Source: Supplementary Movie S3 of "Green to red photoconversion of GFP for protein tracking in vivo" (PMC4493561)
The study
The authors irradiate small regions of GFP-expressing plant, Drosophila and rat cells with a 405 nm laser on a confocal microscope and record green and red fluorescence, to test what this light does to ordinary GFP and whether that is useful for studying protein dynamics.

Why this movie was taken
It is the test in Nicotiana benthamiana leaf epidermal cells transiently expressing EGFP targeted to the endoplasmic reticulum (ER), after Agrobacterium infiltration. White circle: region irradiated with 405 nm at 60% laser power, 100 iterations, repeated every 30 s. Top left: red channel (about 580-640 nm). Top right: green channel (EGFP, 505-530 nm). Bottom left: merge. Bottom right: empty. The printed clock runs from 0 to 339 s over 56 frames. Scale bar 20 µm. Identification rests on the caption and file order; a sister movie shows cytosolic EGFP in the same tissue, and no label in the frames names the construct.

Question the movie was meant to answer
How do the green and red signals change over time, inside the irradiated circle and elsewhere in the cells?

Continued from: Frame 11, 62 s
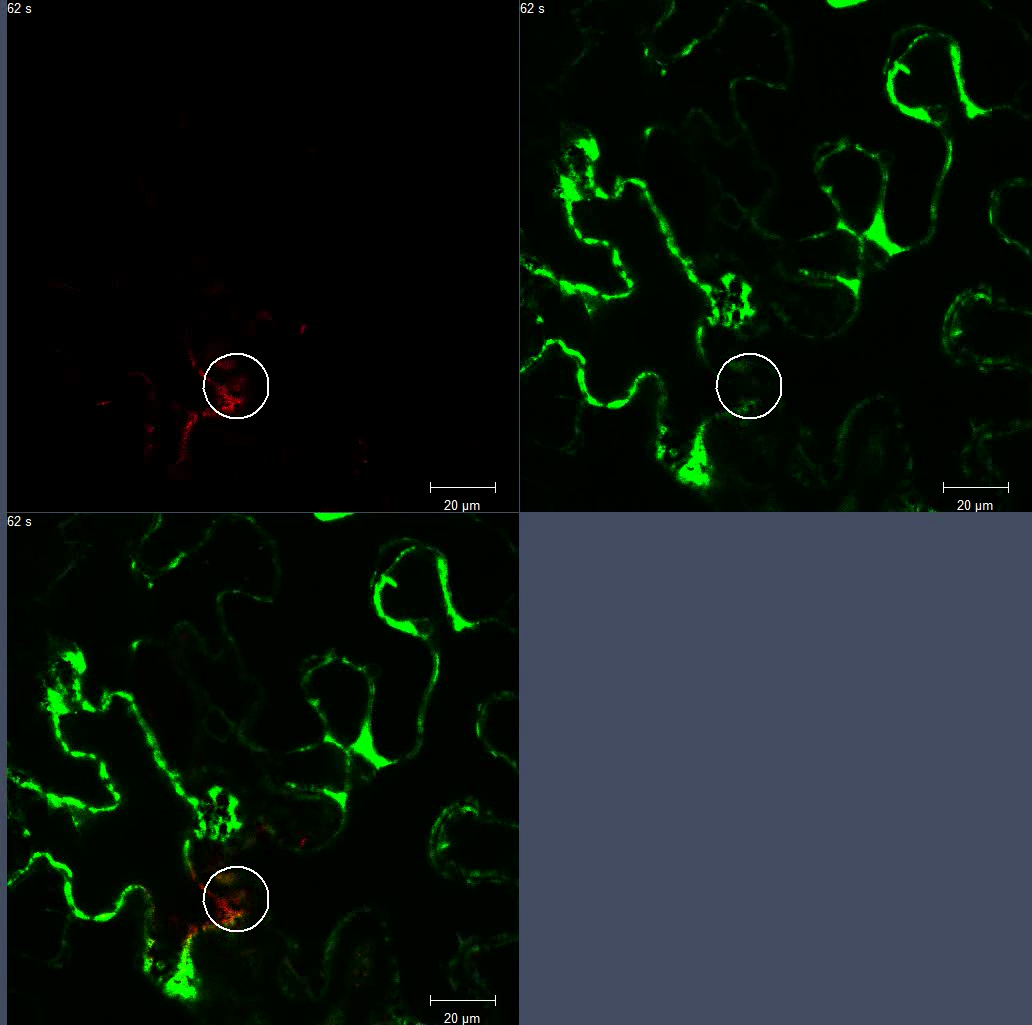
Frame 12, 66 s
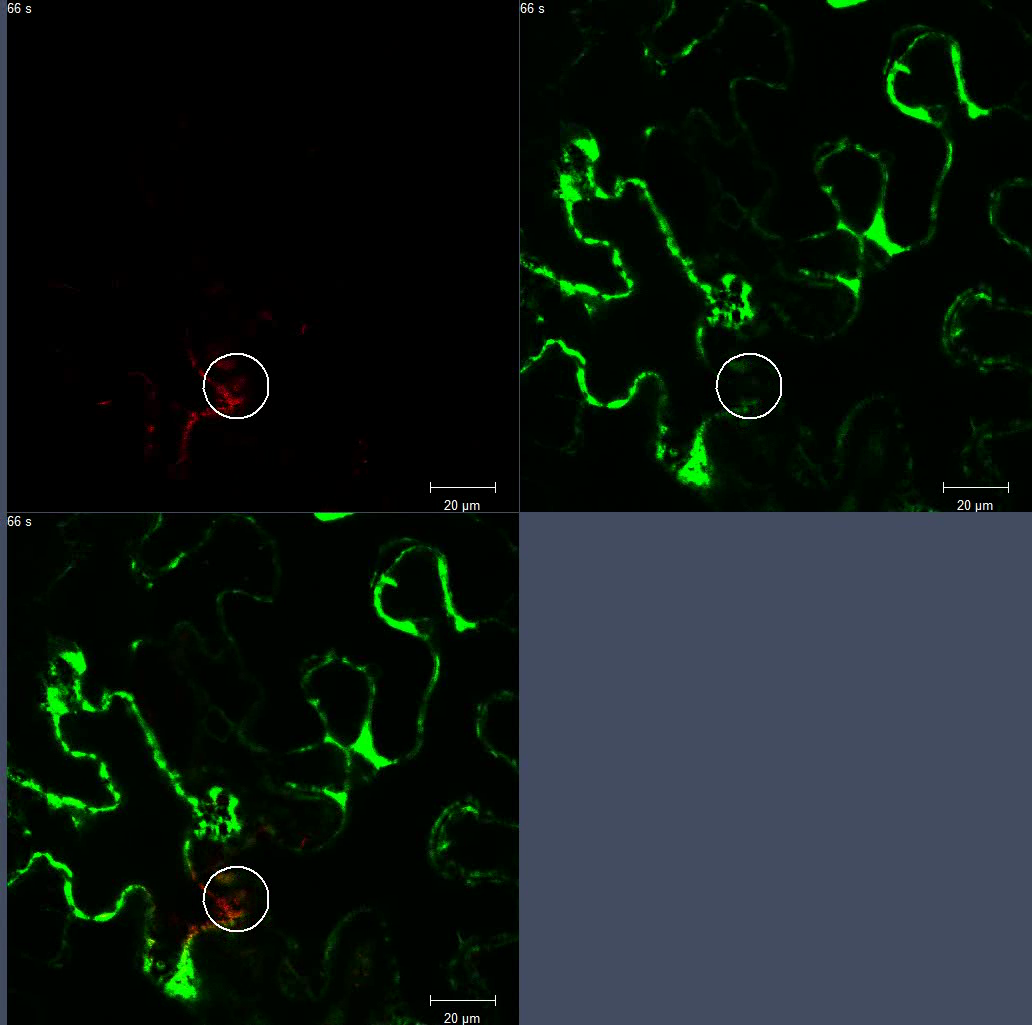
The irradiated cytoplasm changes little over these 4 s, about 12 s after the second dose first became visible. Red in the circle falls by a few per cent while red in the cytoplasm around it gains about as much again, and the speck on the lower wavy margin brightens further, so a slow outflow of altered EGFP continues. The thread through the neck below still joins the red patch. This fits a lasting change in EGFP whose product drains away gradually and does not decay.

Green EGFP has still not visibly refilled the circle. The overlap of the two signals at its lower edge looks a little stronger, which could mean a trickle of unaltered EGFP arriving through the neck, but the difference is no larger than frame-to-frame flicker. The recovery of green elsewhere in the field has nearly levelled off.

The bright meshwork just above the circle has changed the shapes of its gaps, and the distant mottled patch has rearranged too. Cytoplasm close to the irradiated area therefore still moves, so a general arrest of streaming probably does not explain the slow refilling.

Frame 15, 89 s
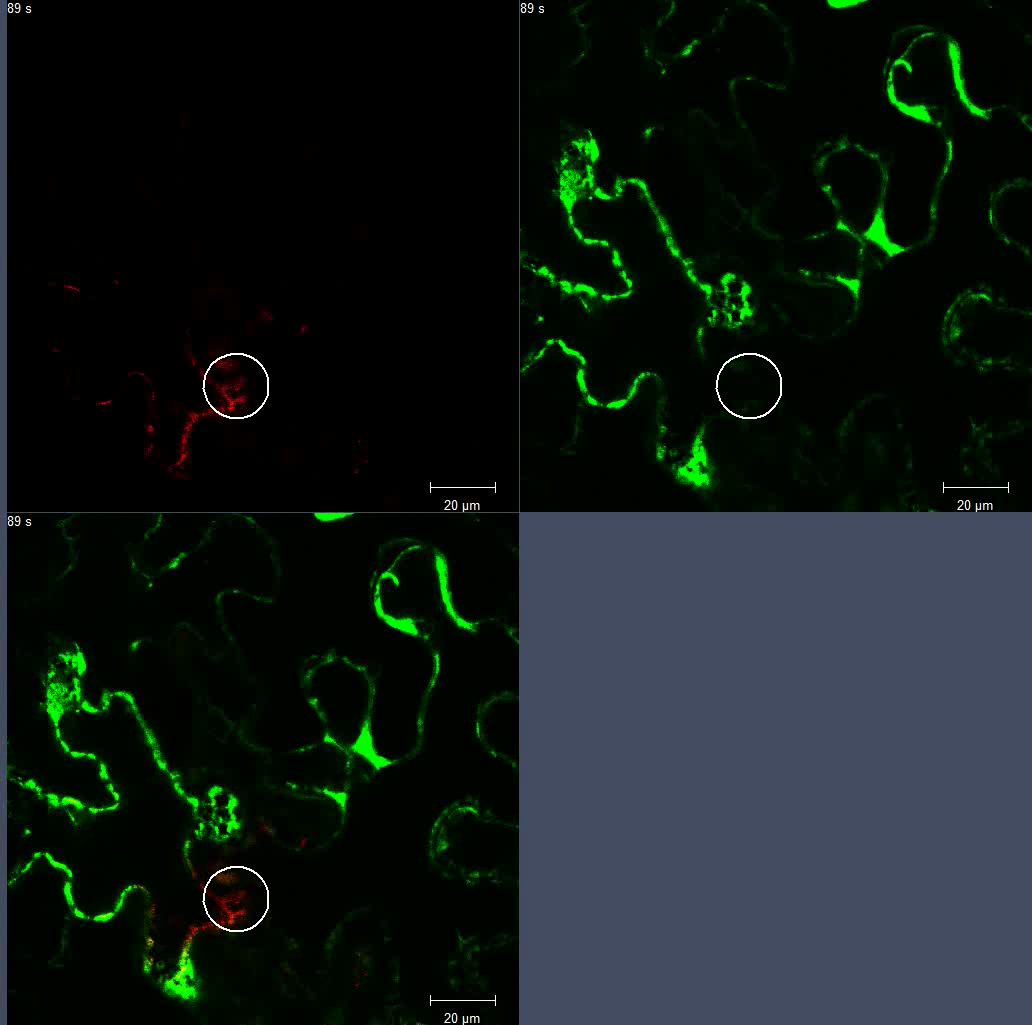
A third dose of 405 nm light has evidently acted during the clock gap from 70 to 85 s, and the circle is now almost empty of green EGFP. Red emission there has hardly risen, probably because little EGFP was left to convert, though the light may also bleach the red form.

The gain is now mostly outside. The red thread through the neck is stronger and reaches the thick cytoplasm, which has lost green along its circle-facing side, and red has strengthened along the margin beside it. Red specks now also stand on both wavy margins, up to almost 60 µm from the circle's centre, where none were seen at the start. Getting there within about 70 s of the first dose needs an average near 1 µm/s, within the range of 0.6-1.5 µm/s measured for organelles in this plant (PMC4591342), so streaming probably helps.

The bright meshwork above, much nearer, shows no clear red and stays largely green. Such uneven spread fits connected ER or streaming better than evenly scattered light. Yet weakly labelled margins on the circle's other side have faded again with this dose, so some stray light probably acts as well. The poor refilling of the circle remains unexplained.

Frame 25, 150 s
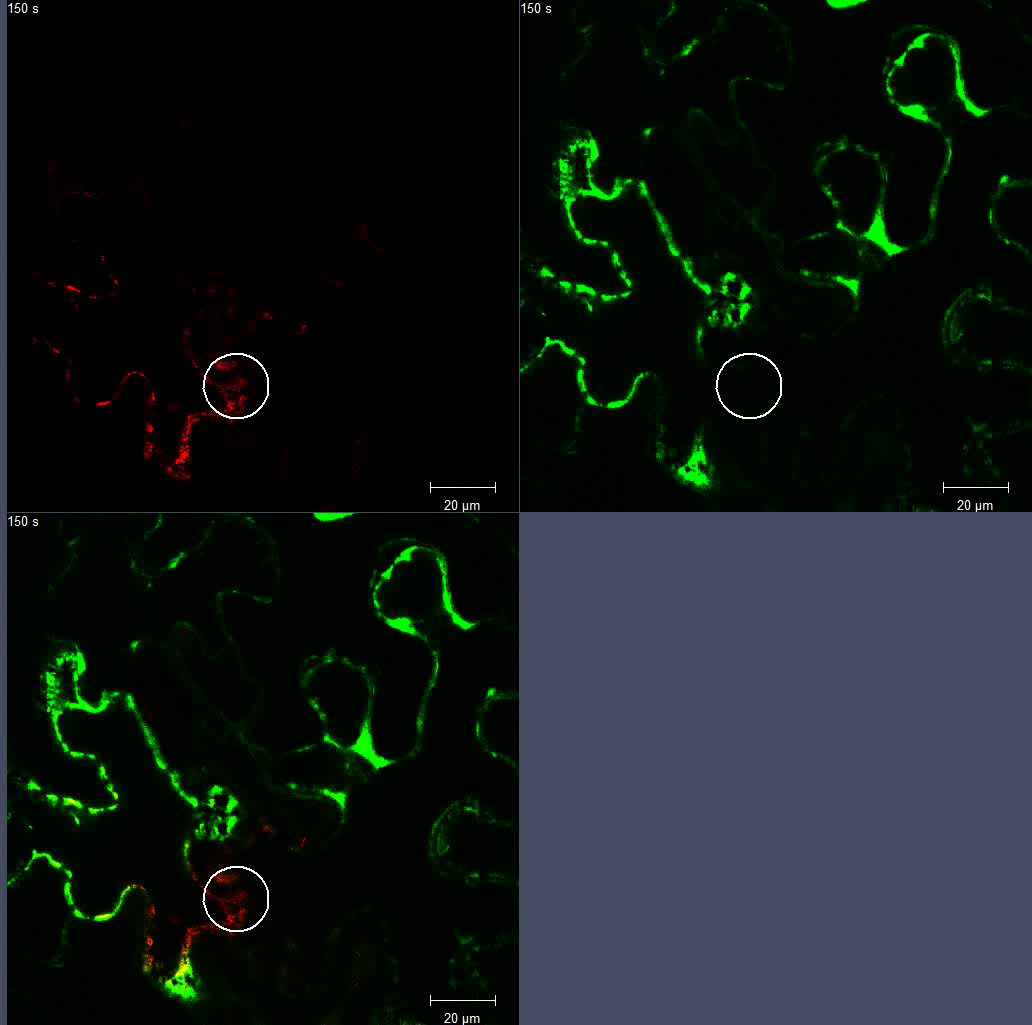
The strongly expressing cytoplasm is spreading the red-emitting form far beyond the irradiated area. Two more doses have evidently fallen in clock gaps, yet red in the circle has not risen, so the altered EGFP made there is probably leaving or bleaching about as fast as it forms, and green has not refilled. The thick cytoplasm below and the margin beside it have lost more green and gained red. Red now also lines two wavy margins that remain green, up to roughly 65 µm from the circle's centre, and faintly enters the mottled patch about 85 µm away.

Red outside the circle rises in the spells between doses as well as across them, which favours transport through connected ER, probably by streaming as well as diffusion, over scattered light. The paths differ: the meshwork just above, though closer, gains only faint red. Weakly labelled margins on the circle's other side have lost more than two thirds of their green with little red, so stray light or drainage of EGFP into the circle may be acting there. A faint red patch also appears at one bright junction in a neighbouring cell, about 60 µm away. Streaming elsewhere goes on: the bright hook in a distant cell has gone.

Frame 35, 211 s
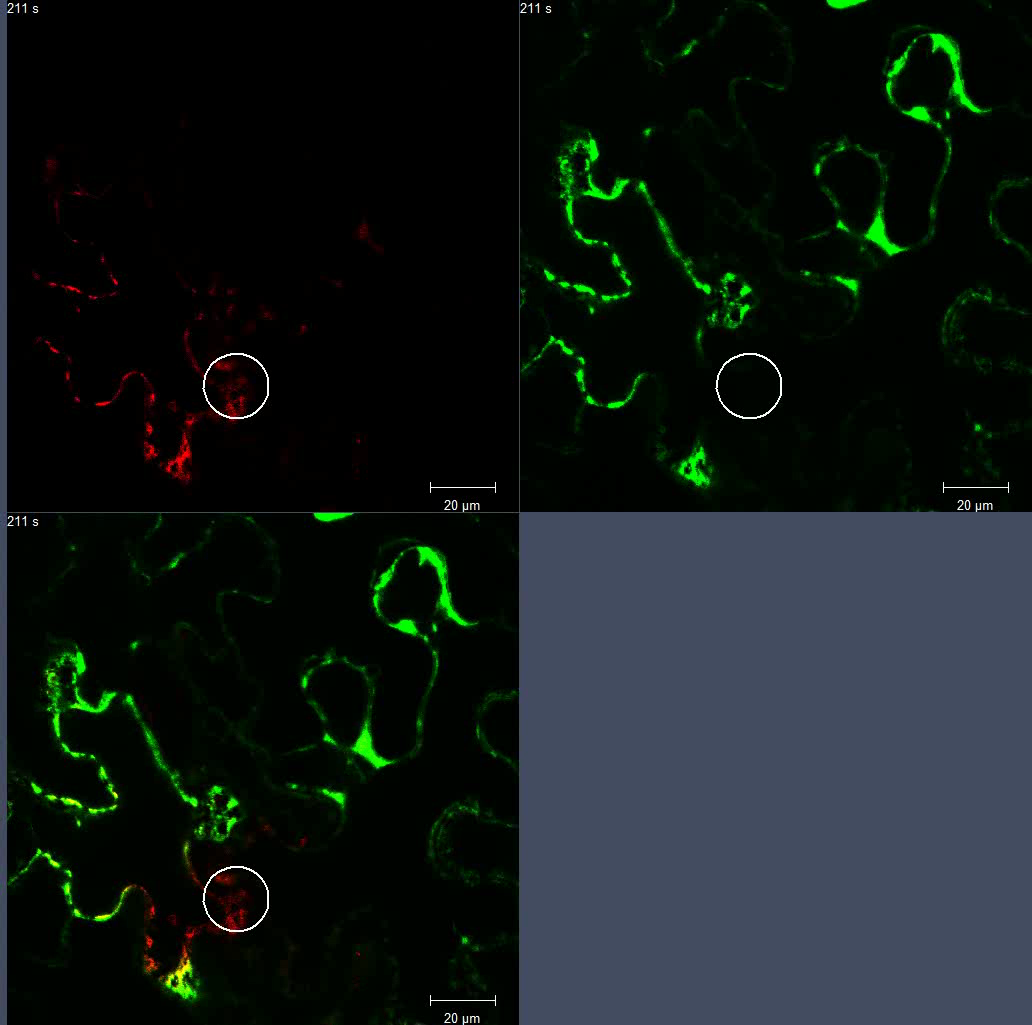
The strongly expressing cell is still distributing altered EGFP around its edge. Two more doses have evidently fallen in clock gaps, yet red in the circle has not risen and green has not returned. The gain lies farther out: the thick cytoplasm below the circle now overlaps red with its remaining green, and the lower wavy margin carries more continuous red. Red has also strengthened along the upper wavy margin and in the mottled patch at its far end, about 85 µm from the circle's centre, so the two are now linked by red.

The straight margin from the meshwork to that patch stays almost purely green, so red follows a route and not distance. That supports transport through connected ER within probably one cell. In the authors' companion movie of cytosolic EGFP, red leaves a smaller circle and green largely returns within about 16 s; the retention here is quite different and fits EGFP held in a more confined compartment, though the dose was also heavier.

The bright junction in a neighbour has reddened further. It was bright green but free of red at the start, so fixed bleed-through does not explain it. One neighbour's cytoplasm bulged inward and then merged with the cortex, so streaming continues.

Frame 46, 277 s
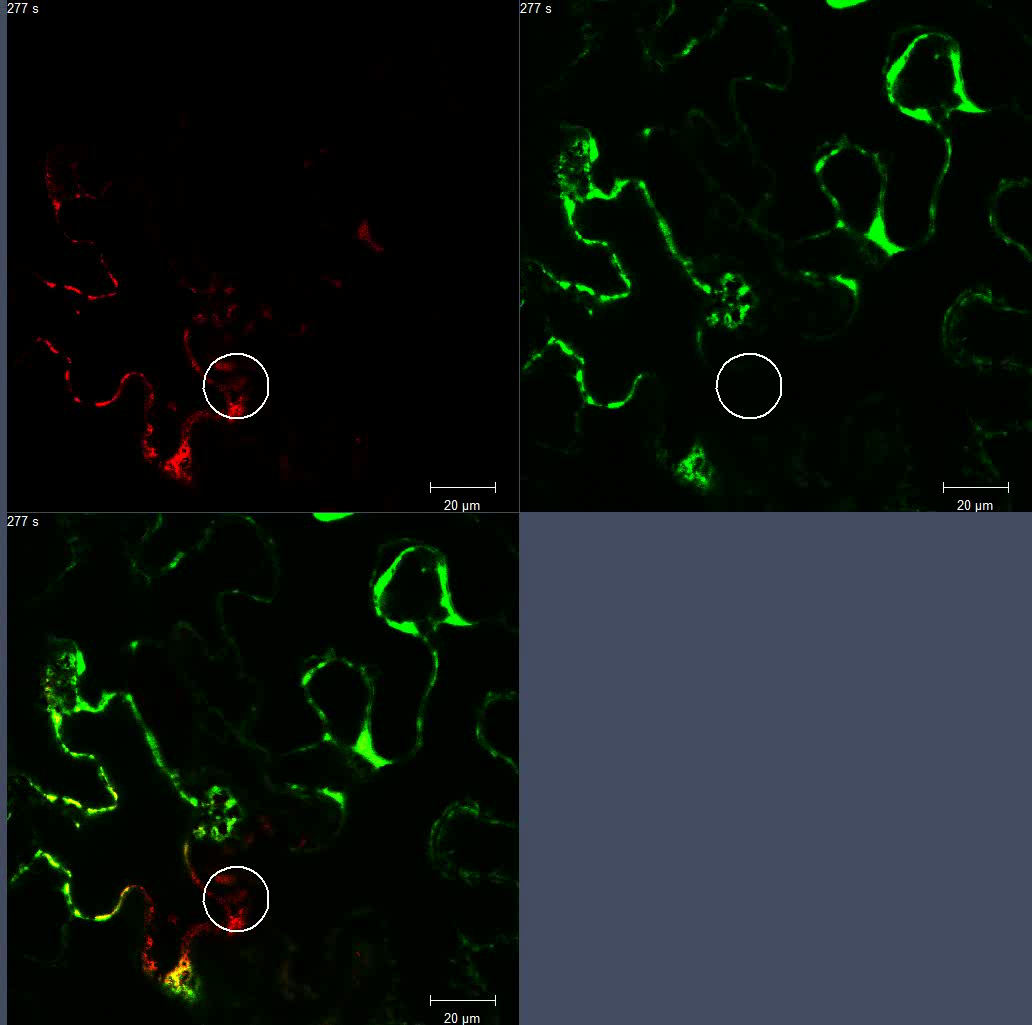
The strongly expressing cytoplasm keeps exporting altered EGFP while its store of green EGFP shrinks. After about two more doses in clock gaps, the thick cytoplasm below the circle is clearly dimmer in green, and its red thread now runs almost unbroken to a brighter red patch at the circle's lower edge. This fits EGFP being drawn through that neck, converted as it enters the light, and carried back out. Red at that edge has risen by about a third since 211 s, while the rest of the circle is unchanged.

The lower wavy margin now carries nearly continuous red. Farther off, red has strengthened where the upper wavy margin joins the mottled patch, while most of the straight margin on the patch's other side stays green. The meshwork above the circle is itself reddening slowly, probably supplied through the short margin that joins it to the circle. Routes therefore seem to differ in speed and are not simply open or closed.

The distant bright junction has also reddened. Imaging light alone does not explain this well, because an equally saturated loop farther off has hardly changed; stray 405 nm light, a hidden difference in EGFP level or passage between cells remain possible.

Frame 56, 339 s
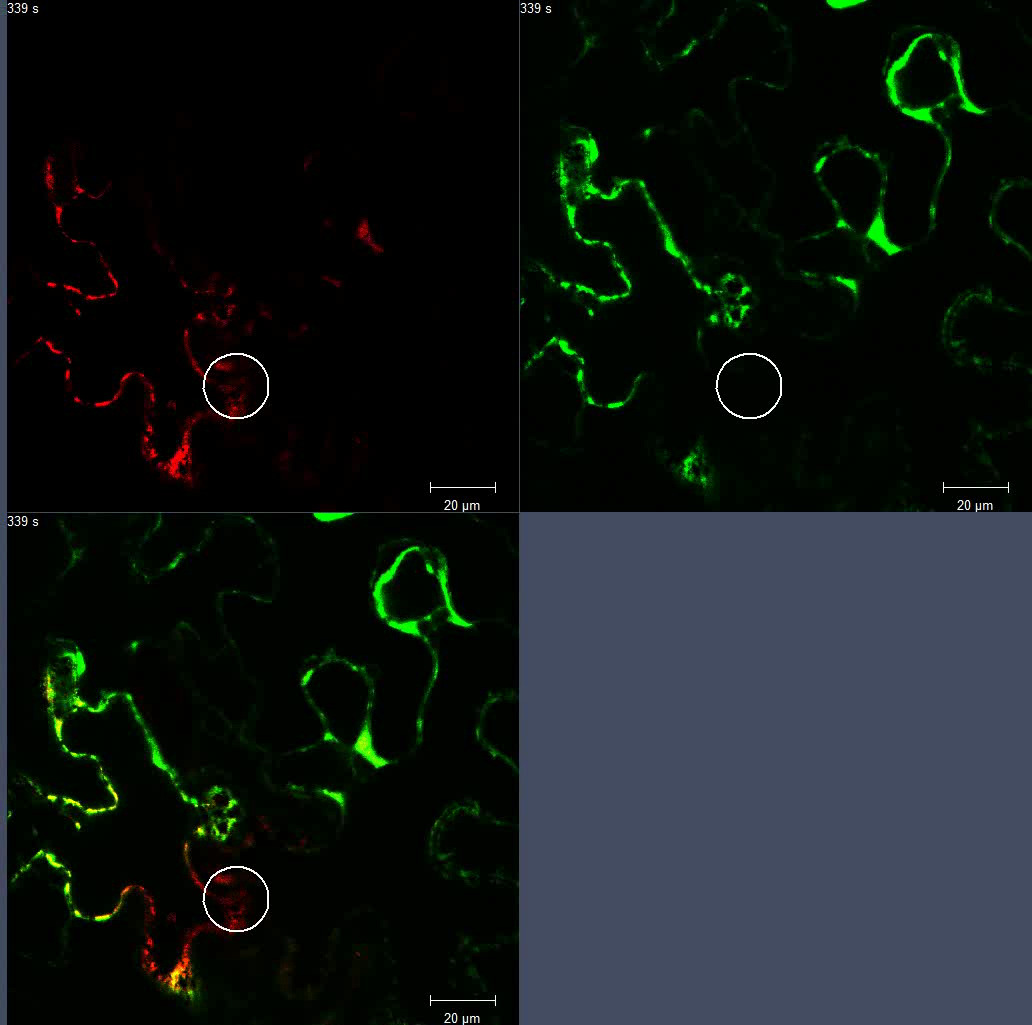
The strongly expressing cytoplasm is still moving altered EGFP outward, while its irradiated part is running low. After about two more doses in clock gaps, the circle shows no green recovery. The red patch at its lower edge has dimmed, so the supply that fed it at 277 s was at least partly transient; bleaching, export or exhausted supply could each explain the loss.

The clearest gain is about 85 µm away, where red now forms a bright streak along the side of the mottled patch that joins the upper wavy margin, and that margin is now lined with red. The meshwork close to the circle has gained clear red too, and has lost about half its green since the start. Only the straight margin between the two stays mostly green. This strengthens the case for transport along connected cytoplasm by routes of unequal speed, probably within the ER of one cell.

The distant bright junction has reddened further, while an equally bright loop and a bright patch at the edge of the field stay almost free of red, so conversion by imaging light alone is unlikely. Overall, the movie fits lasting photoconversion alongside bleaching, but it cannot prove ER location or exclude light-induced autofluorescence.

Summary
Leaf epidermal cells hold EGFP in thin cytoplasm around large vacuoles, where ER lumen connections, diffusion and streaming can redistribute it. From 0 to 8 s the strongly expressing cytoplasm was bright green and almost free of red. The first 405 nm dose, between frames before 23 s, removed about three quarters of the circle's green emission and produced a red-emitting form. Later doses, first visible near 54 s and by 89 s, nearly emptied the circle of green. The kymograph shows these losses as steps. Each dose also dimmed green in every cell by about a sixth, and most of that returned within about 16 s. The circle regained no more than the rest of the field, so it did not visibly refill.

Altered EGFP also appeared beyond the circle: in the neck below by 23 s, in the thick cytoplasm by 89 s, as specks on wavy margins almost 60 µm from the circle's centre by 89 s, and faintly about 85 µm away by 150 s, brightening there by 339 s. It kept rising between doses as well as across them. Green fell in the thick cytoplasm and the lower margin nearest it. Weakly labelled margins within about 35 µm on the circle's other side faded in steps with little red; distant cells stayed mostly green, and streaming continued. The pattern fits lasting photoconversion with bleaching, followed by transport through connected cytoplasm, probably ER, with some stray light.

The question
The movie answers this clearly for the visible signals and partly for their cause. Inside the circle, green EGFP falls stepwise and does not recover (0, 23, 62 and 150 s; kymograph), while red appears at 23 s, changes modestly and is dimmer by 339 s. Elsewhere in the strongly expressing cytoplasm, red rises progressively along particular margins (62, 150, 339 s) as green declines nearer the circle. Neighbouring cells gain little red, except at one bright junction and faintly near it, but those close to the circle lose much green. Saturation hides small green losses, and the doses themselves are not imaged. Without non-expressing and unirradiated controls, photoconversion, bleaching, autofluorescence and imaging-light effects cannot be fully separated, and the pattern cannot prove ER location.

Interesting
First, red follows routes of unequal speed: it reaches wavy margins almost 60 µm away by 89 s, before the nearer meshwork clearly reddens, and at 339 s the straight margin is still mostly green. This could reflect streaming direction, ER continuity or a boundary between cells. I am fairly sure of the pattern, less of the cause. A plasma membrane marker, z-stacks and actin inhibition would help separate these.

Second, the circle does not visibly refill between doses, although red leaves it and thick cytoplasm nearby gradually loses green. Luminal GFP in N. benthamiana ER usually recovers with half-times of 0.5-5 s in small bleached areas (PMC5853952), and in the authors' companion movie of cytosolic EGFP green largely returns within about 16 s. Here exchange may pass through a narrow neck, or local light damage may hinder it; the larger circle and heavier dose also matter. The lack of refilling is clear; the explanation is a guess. Fast imaging after one weaker dose, compared with 488 nm bleaching, would test it.

Third, a bright junction about 60 µm away in a neighbouring cell reddens from about 150 s. It had no red at the start, and an equally saturated loop farther away stays almost free of red, so neither bleed-through nor imaging light alone explains it well. Stray 405 nm light, a higher EGFP level hidden by saturation, or passage between cells are possible. My confidence in any one is low. Imaging without 405 nm at several 488 nm powers, with emission spectra, would test it.

